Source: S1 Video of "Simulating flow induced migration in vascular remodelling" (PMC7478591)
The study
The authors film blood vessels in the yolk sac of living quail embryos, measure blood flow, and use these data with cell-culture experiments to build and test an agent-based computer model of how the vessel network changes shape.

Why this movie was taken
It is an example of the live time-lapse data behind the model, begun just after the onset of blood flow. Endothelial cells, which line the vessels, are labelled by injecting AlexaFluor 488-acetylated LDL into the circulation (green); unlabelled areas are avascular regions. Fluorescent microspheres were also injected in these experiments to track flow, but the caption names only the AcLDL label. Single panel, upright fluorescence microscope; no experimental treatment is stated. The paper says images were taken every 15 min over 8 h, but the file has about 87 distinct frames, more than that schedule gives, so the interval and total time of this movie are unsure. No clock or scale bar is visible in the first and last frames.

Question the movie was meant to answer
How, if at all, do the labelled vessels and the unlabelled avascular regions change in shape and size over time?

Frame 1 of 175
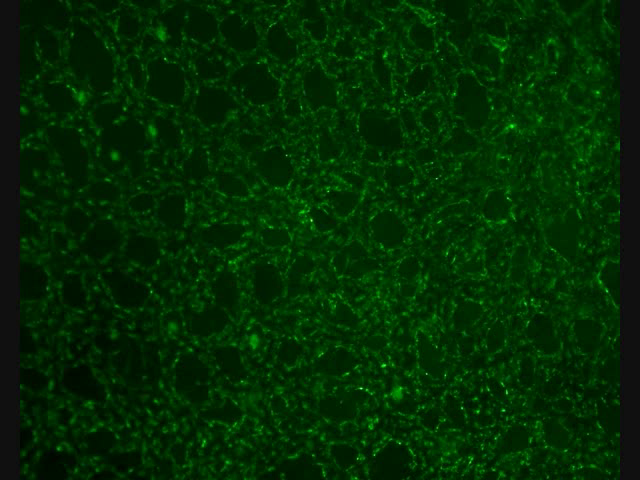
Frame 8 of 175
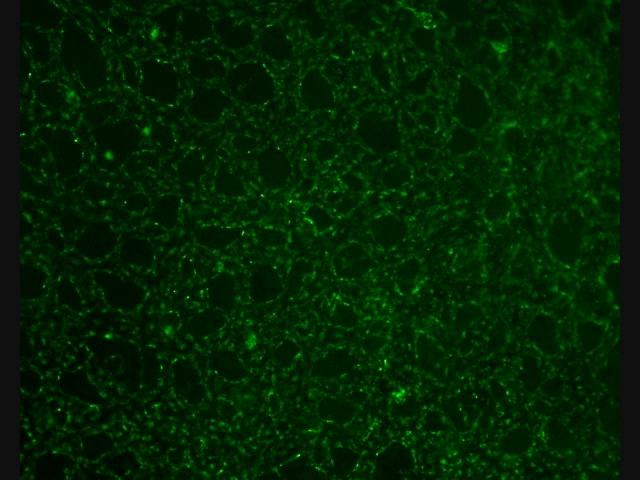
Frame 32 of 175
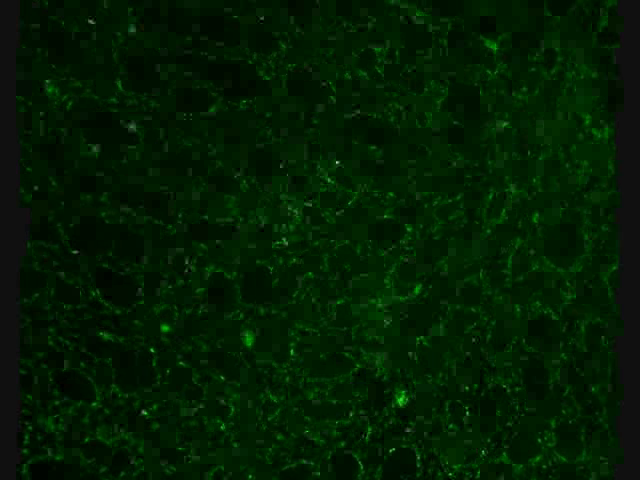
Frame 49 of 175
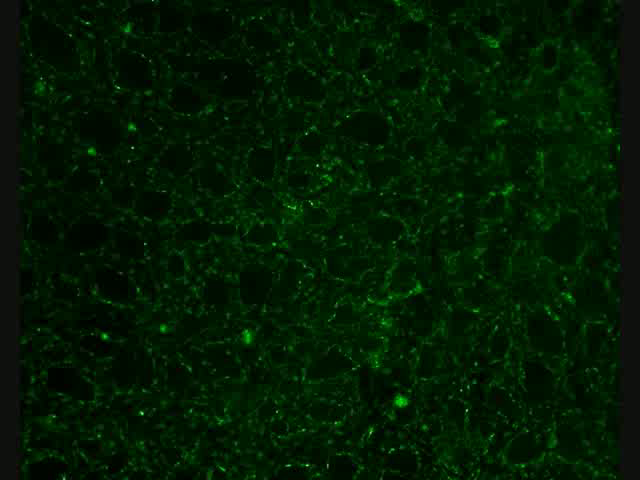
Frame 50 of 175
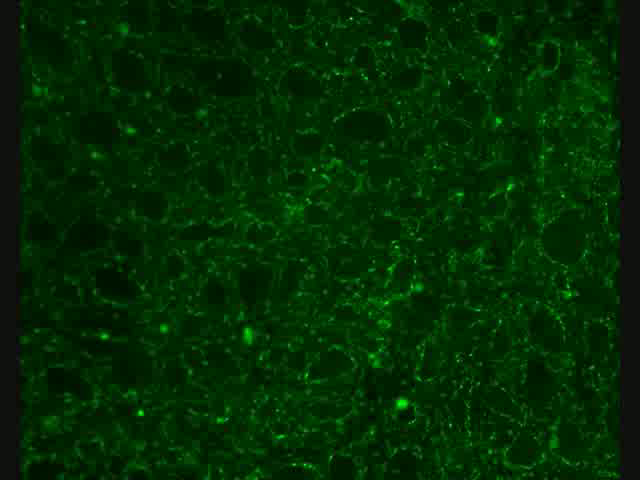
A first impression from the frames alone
The banks part locally while the neighbouring mesh hardly stretches. Seen and measured in the earlier summary: bodies flanking the corridor separate by about a quarter, while two crowded-side bodies change spacing by only a few per cent. The gain nearly equals the corridor's gain in width. Inference: much of the vessel width may come from pushing or pulling the banks apart, not only from endothelial migration or removal of pillars. Pressure dilation, or tissue tension opening a weak line, would both fit. A migration-only model would miss this. Tilt and few landmarks limit confidence.

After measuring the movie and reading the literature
A new vessel's two banks move apart
In one film of a quail yolk sac, the tissue on the two sides of a forming large vessel moved apart by about a fifth to a quarter; while the channel opened, this made up roughly 35-40% of its widening and the rest was former capillary mesh turning into open channel.

The first reader claimed that the two sides of the oblique corridor move apart while the nearby mesh hardly stretches, and that the gain nearly equals the corridor's gain in width. The parting holds in the one corridor there is, the static mesh is overstated, and the near-equality fails.

No test of cause could be run: there is no flow, pressure or tension record, no stopped heart, and no second embryo. The only other movie is a simulation.

The file contains 30 distinct images, consistent with the paper's 15 min schedule. I tracked the tissue densely. The tracker recovers a known opening to 0.27 px. When a corridor only darkens without moving, it reports under 0.7 px at +/-50 and +/-70 px but false gains at narrower baselines, so I used wide ones. That null is shorter than the real chain.

The reader's bodies reproduce: 26% across the corridor, 4% on the crowded side. Over the film, points 60 px either side gain 21.5 px, 23% (CI 18-29). But left mesh also gains 9-15%, and the intervals overlap. Two bodies were too few to show this.

Timing separates them. Up to frame 84 the corridor zone grows 7%, no more than the left mesh. From 84 to 174, as the dark channel opens, it stretches 14% (CI 11-19) against -2 to +4% in three left bands. The right band does not fit so neatly: it shrinks 9% early and grows 10% late, indistinguishable from the corridor. Low-pass images dominated by islands repeat the late parting (17-18 px), without their own null. All three corridor segments part, by 12-17 px, while the dark channel widens by 33-47 px. Parting is therefore about 35-40% of the widening, less if general growth is subtracted; the rest is labelled mesh becoming channel.

The simplest cause, untested, is a vessel that dilates and pushes its banks while capillaries coalesce. Tension or migrating endothelial sheets are not excluded.

The source paper notes 10-15% overall growth, scales it uniformly and uses rigid registration; its model already has outward and avascular forces. I found no local bank parting in the text or Figs 3, 6, 8 and 9; other figures were read only as legends. Coalescence of mesh is published in chick CAM and quail. What is left is a measured share and timing in one corridor, of an ordinary kind of event. Strain maps across the archived embryos would be the next test.

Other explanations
1. Tracker following receding margins. Against: erosion-only null under 0.7 px at +/-50 and +/-70 versus 21-22 px. Remaining doubt: null shorter than real chain, and no null was run for the low-pass tracking, so a check is supportive, not independent proof. Probability 0.1.
2. Uniform growth only. Fits the first half; whole-film intervals overlap. Against: late corridor 14% (CI 11-19) versus left mesh at most 4% (CI 1-8). The right band does not exclude it. Probability 0.07.
3. Tissue tension opening a weak line. Same geometry; right band stretches late. Against: left flank does not stretch, though recoil could explain that. Probability 0.2.
4. Endothelial sheets migrating and carrying bank texture: AcLDL marks endothelium, so tracked texture is mostly endothelial. Against: low-pass images dominated by islands move similarly. Probability 0.15.
5. Tilt, bulging or registration. Rigid shifts cancel in separations; bulging of a rounding vessel could change projected distance by a few px and was not tested. Probability 0.08.

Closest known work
Nearest: PMC8669669 (opened, passages read), coalescent angiogenesis in chick CAM: isotropic mesh becomes a preferred pathway that enlarges by capillary coalescence and pillar removal, with islands rearranged along it and enlarged beside it. Same: the sequence and the larger share of the width. Left as new: the measured bank parting, its share, and its switch from general to local growth, in one quail corridor.
PMC7947306 (opened, passages): review by the source group; enlargement by migration and fusion, AcLDL time-lapse of quail vitelline vessels. No bank-displacement share in the passages read.
PMC2939056 (opened, passages): quail endothelial motion separated from tissue drift by PIV; vitelline arteries form by coalescence. No cross-vessel strain in the passages read.
PMC7478591: source. PMC3775417 not available. PMC4138559: abstract opening only. Eight searches; work on tissue growth and flow in chick yolk sac was searched for and not found in this collection, so it is an unchecked lead.

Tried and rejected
Rejected: baselines of +/-25 and +/-35 px and the -120 to -30 px band, because the erosion-only null gave false changes; hence the flank compression seen there (95->90 px) is not claimed. First seeds for the bodies were off on frame 1 and corrected. The top-left strain minimum comes from points leaving the frame.
Against my reading: whole-film corridor and left-mesh intervals overlap; right band -9% early and +10% late; far left mesh still +4% late; early corridor growth is not local; left compression not significant (all). Local ratios elsewhere in the field scatter widely, e.g. IQR 0.97-1.32 for 50 px baselines more than 250 px away. Separation grows to +26 px at -110 to +85, so localisation is not perfectly sharp. Tracks fold at the bend (a check picture), where single points are unreliable. Dark width depends on an 85% brightness threshold, so the share is approximate.

